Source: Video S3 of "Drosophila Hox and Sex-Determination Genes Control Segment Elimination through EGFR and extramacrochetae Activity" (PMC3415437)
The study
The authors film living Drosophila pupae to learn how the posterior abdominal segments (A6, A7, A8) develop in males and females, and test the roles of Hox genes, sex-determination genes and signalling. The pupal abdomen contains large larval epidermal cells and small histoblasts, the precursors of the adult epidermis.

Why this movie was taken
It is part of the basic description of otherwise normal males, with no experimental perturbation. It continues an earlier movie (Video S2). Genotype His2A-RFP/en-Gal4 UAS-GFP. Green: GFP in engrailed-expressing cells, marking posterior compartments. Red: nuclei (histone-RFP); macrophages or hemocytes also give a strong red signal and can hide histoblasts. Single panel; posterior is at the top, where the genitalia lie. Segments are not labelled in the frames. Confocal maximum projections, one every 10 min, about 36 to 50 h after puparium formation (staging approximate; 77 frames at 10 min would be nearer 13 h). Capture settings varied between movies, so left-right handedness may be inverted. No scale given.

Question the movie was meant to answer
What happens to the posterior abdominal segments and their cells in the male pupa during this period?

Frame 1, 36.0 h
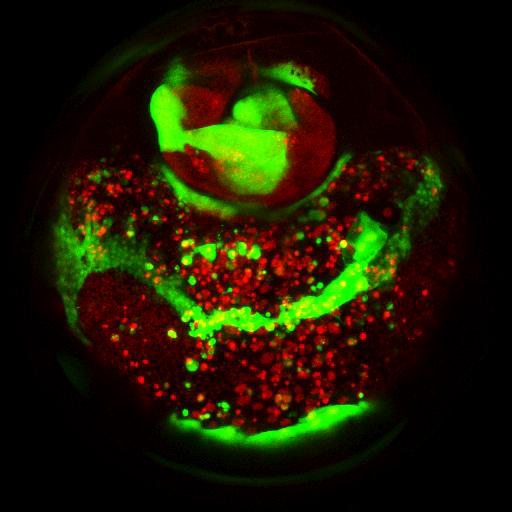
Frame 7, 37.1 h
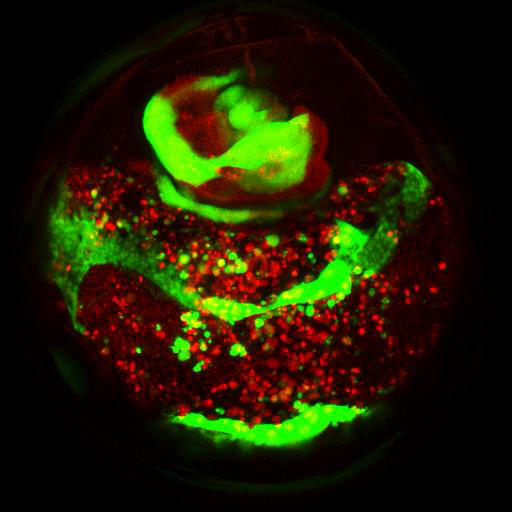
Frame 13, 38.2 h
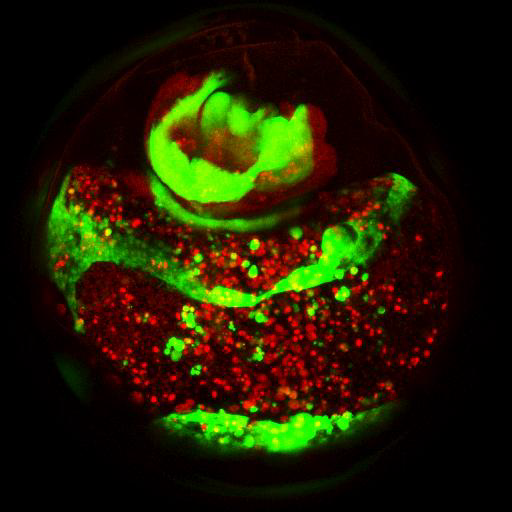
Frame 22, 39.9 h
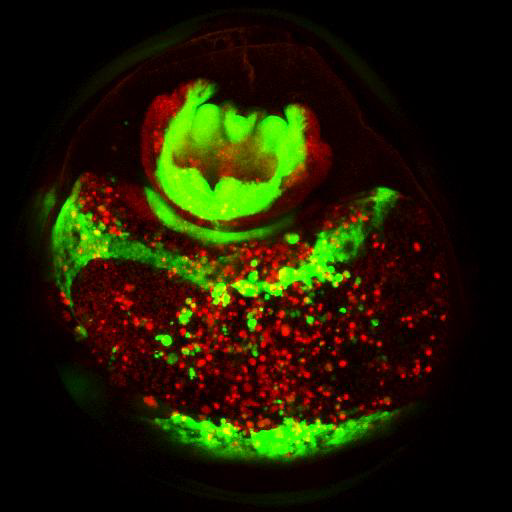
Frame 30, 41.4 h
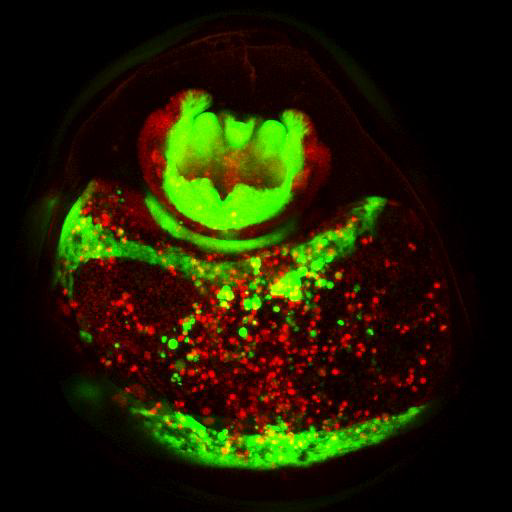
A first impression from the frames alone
Larval A7 posterior cells seem to be cleared without a posterior histoblast band replacing them at the midline. Seen: at 36 h a transverse row of rounded GFP-positive bodies lies in this territory and scatters within about 1-2 h. The two more anterior compartments break up and are then filled by finely textured GFP tissue, but no separate band appears here at the midline before the gap closes around 44 h. Inference: in A7, larval loss may be uncoupled from histoblast replacement, so the gap could close partly because A7 histoblasts never populate the dorsal midline. Established: adult males normally lack a visible A7. Hidden, dim or fused A7 posterior cells are alternatives.

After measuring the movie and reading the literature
A vanishing fly segment shows no new rear stripe
In three of three male fly pupae measured, no separate rear stripe of the disappearing seventh abdominal segment was detected along the back as the segment closed, although in one other movie that segment's adult precursor cells do reach the midline.

The male seventh abdominal segment (A7) is removed in the pupa. The first reader saw a row of green bodies in A7 at 36 h scatter with no Engrailed stripe replacing it, and proposed that A7 histoblasts may never populate the back. The decisive test, lineage labelling of A7 posterior (A7p) histoblasts, is not in the deposited movies, nor is an en-GFP animal with a normal A7p stripe. The cause is therefore untested.

The row is real: on the midline profile it lies between the genital arc and the A6 posterior band at frame 1 and is gone by frame 9. But S2, covering earlier hours in one pupa, shows the A7p larval band already dismantled, its largest piece falling from 9,006 to 275 pixels over frames 1-41. I infer that the 36 h bodies are debris, probably inside hemocytes. Their counts do not fall and their spread shows no clear trend, so clearance and scattering are not confirmed by number.

That A7 histoblasts fail to reach the midline is contradicted. In S4 (one of one histoblast-marker movies opened) A7 nests span it, and Figs S2A and 3A-B show nests meeting and delaminating. That marker does not separate anterior from posterior cells.

A narrower claim survives. In three of three males measured (S3, S12, emc mutant S13) no separate A7p stripe is detected at the midline, while A6p and the arc are. S13 is informative because A7 is kept there. Dim tissue is not excluded: S3 has a haze of 10-50 grey levels, and S13 shows weak lateral green fragments early on.

Why is unknown. A7p nests exist at 15 h (Fig 1A). In S2 a textured patch beside the A7p larval band looks fragmented by frames 18-28, but its area fell and then rebounded: one side of one pupa, unconfirmed. In Fab-7 males sparse lateral hh cells lie beside a full A5p band, an analogy only. The cells may be lost, stay lateral, lose en, or join the arc.

The source paper plots both the A7p larval loss (Fig 2A) and a stripe-free A7 (Fig 4I-J); I found no sentence about the stripe in the passages read. It cites earlier work on compartmental transformation in male A7, in inconsistent directions, which I could not read and which may already explain this. Interest is modest.

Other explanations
Likelihoods are not exclusive.
1. A7 histoblasts never populate the midline (first reader). For: no new green in S3. Against: S4 and paper Figs S2A, 3A-B. 3% for the whole segment.
2. A7p histoblasts reach the midline but lack en, or are respecified. For: A7p nests exist at 15 h and fuse with A7a (Fig 1A); the source cites compartmental transformation, in two directions (A7p to A6a; A7a to A6p). Against: nothing direct. 30%.
3. A7p histoblasts are few and stay lateral. For: weak lateral fragments in S13; in S6 sparse lateral hh-RFP cells beside a full A5p band, probably A6p with A7 identity. Against: not seen clearly in S3 or S12. 35%.
4. A7p is fused into or hidden under the 'A8p' arc. For: the arc abuts A7, and projections hide depth. Against: in S2 the arc coexists with the A7p larval band at frame 1. 20%.
5. Too dim, or masked by hemocytes. For: 10-50 grey-level haze in S3. Against: arc and A6p are detected in the same profile; S13 has little debris and its field reads near zero later. 15%.

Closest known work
PMC3415437 (source, opened in passages) is the nearest: same A7 larval loss and histoblast extrusion, and its Figs 2A and 4I-J plot the same A7p loss and stripe-free A7. What is left as new is only the explicit statement that no en-positive A7p stripe is detected at the midline, even where emc males keep A7. Its reference 15 (Wang et al. 2011, identified from memory) is cited for compartmental transformation, restricted apoptosis and absent wg in male A7 and may already explain it; I could not read it (guessed id). PMC4207640 (passages opened): high Abd-B in A7 and male A7 absence; no A7p in the passages seen. PMC4538364, PMC7729853, PMC11472926: abstracts in search results only, not opened.

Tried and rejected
Area of the lateral A7p patch: fell to frame 19, then rebounded (other green tissue and debris may enter the window), so it does not support loss. Count and spread of GFP bodies in S3: no net fall, no clear spreading trend. S6 midline profile as a direct A7p test: identities are shifted in Fab-7 and genitalia enter the rows, kept as analogy. Red channel as a histoblast count: hemocyte nuclei dominate. S13 profile: the window began at y 185, so the arc is registered only from frame 17; the earlier arc is visible in the kymograph.

